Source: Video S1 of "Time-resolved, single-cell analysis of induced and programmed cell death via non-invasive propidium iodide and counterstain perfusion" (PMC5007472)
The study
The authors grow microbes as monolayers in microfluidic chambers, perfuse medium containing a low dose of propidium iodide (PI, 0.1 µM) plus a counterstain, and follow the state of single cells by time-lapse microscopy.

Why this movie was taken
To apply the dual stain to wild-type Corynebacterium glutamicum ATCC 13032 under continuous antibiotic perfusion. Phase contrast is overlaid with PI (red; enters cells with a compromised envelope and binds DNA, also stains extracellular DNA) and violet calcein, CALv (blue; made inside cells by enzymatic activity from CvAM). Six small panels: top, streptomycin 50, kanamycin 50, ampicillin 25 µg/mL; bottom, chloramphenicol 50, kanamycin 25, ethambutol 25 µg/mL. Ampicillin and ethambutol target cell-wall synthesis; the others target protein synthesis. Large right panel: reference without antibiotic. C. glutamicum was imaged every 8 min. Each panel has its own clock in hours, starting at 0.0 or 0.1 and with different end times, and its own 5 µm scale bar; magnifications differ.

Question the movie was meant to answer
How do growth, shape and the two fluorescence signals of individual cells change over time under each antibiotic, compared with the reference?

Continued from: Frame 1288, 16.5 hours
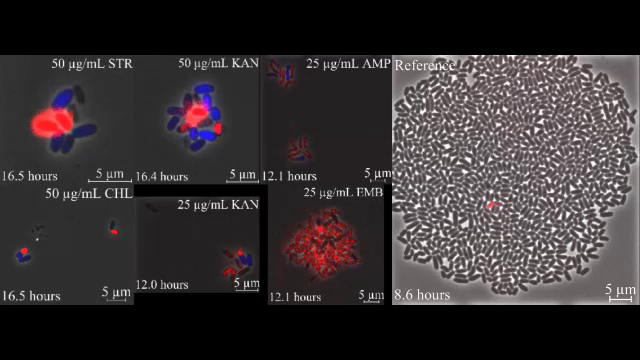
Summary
*Corynebacterium glutamicum* grows by adding wall at its poles and divides by snapping into hinged daughters. Untreated cells kept this up, doubling colony area in about 1.7 h and merging into one colony of hundreds by 8.6 h without visible calcein, probably because division dilutes it and cells export it (PMC4625966).

Ribosome inhibitors stopped division early: streptomycin and 25 µg/mL kanamycin cells roughly doubled first, while chloramphenicol cells never separated, though one formed a septum-like waist. Arrested cells accumulated CALv unevenly, then died one by one: from 1.3–1.4 h in 50 µg/mL kanamycin, about 3 h under chloramphenicol and in 25 µg/mL kanamycin, where a rod was lost amid PI haze, and 3.6 h under streptomycin. Some kept stained DNA inside an intact outline; others burst or spilled it. Deaths continued to about 16 h, beside CALv-positive sisters.

Wall inhibitors first allowed division. Ampicillin cells mostly stopped dividing by 1.2 h, lengthened until about 2 h and died one at a time from 2.6 to 11 h. Ethambutol cells went from one pair to dozens before PI appeared at 3.8–4.0 h, spread outward from 4.3 h and reached peripheral rods by 9.7 h, while the colony still slowly expanded to about 10 h. Some surviving ampicillin-treated rods gained CALv late; one of these then failed at 11.0 h.

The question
Partly answered. Growth and PI responses are clear: by 3.2 h ribosome-inhibited and ampicillin colonies have stalled, ampicillin cells are dying and ethambutol cells still multiply; at 5.6 h ethambutol death is widespread; at 11.9 h dead and CALv-positive cells sit side by side; at 16.5 h chloramphenicol claims another cell. The reference stays almost free of both signals.

Shape changes modestly. Most cells remain rods; streptomycin cells swell after division stops, widening by roughly 20–35% between 1.0 and 3.8 h, including one without fluorescence, and ampicillin rods lengthen. CALv is harder to read because single images dim colony-wide, at different moments in different chambers, which suggests detection. Slower changes in single cells are more trustworthy. Few colonies, unequal durations and no drug removal prevent ranking potency or proving that CALv-positive cells could regrow.

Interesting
Dead cells can become PI-negative. A streptomycin cell stained at 4.1 h was a pale, unstained shell by 5.3 h, and a kanamycin cell emptied between 12.7 and 13.3 h, so endpoint PI counts may miss deaths. I am fairly confident of the signal loss, less so of its cause. A membrane or wall label, an independent DNA stain and added nuclease would test DNA loss.

Ethambutol death, after a first focus among upper rods, built up centrally and reached the edge hours later (5.6 and 11.9 h). Other work found polar growth blocked, division preserved and at most 5% dead within 3 h (PMC5296602), so failure after 4 h may need several divisions on weakened wall. Crowding or released material may also matter. The pattern is clear, its cause a guess. Lineage tracking, and growing cells in single-file channels, would separate ancestry from position.

Two adjoining untreated cells became PI-positive around 8.2 h while neighbours grew. Prophage induction or faulty separation could strike sisters together. I am confident of the PI entry, moderately that they are sisters, unsure of cause. Compare prophage-free strains and add a phage-promoter reporter with lineage tracking.

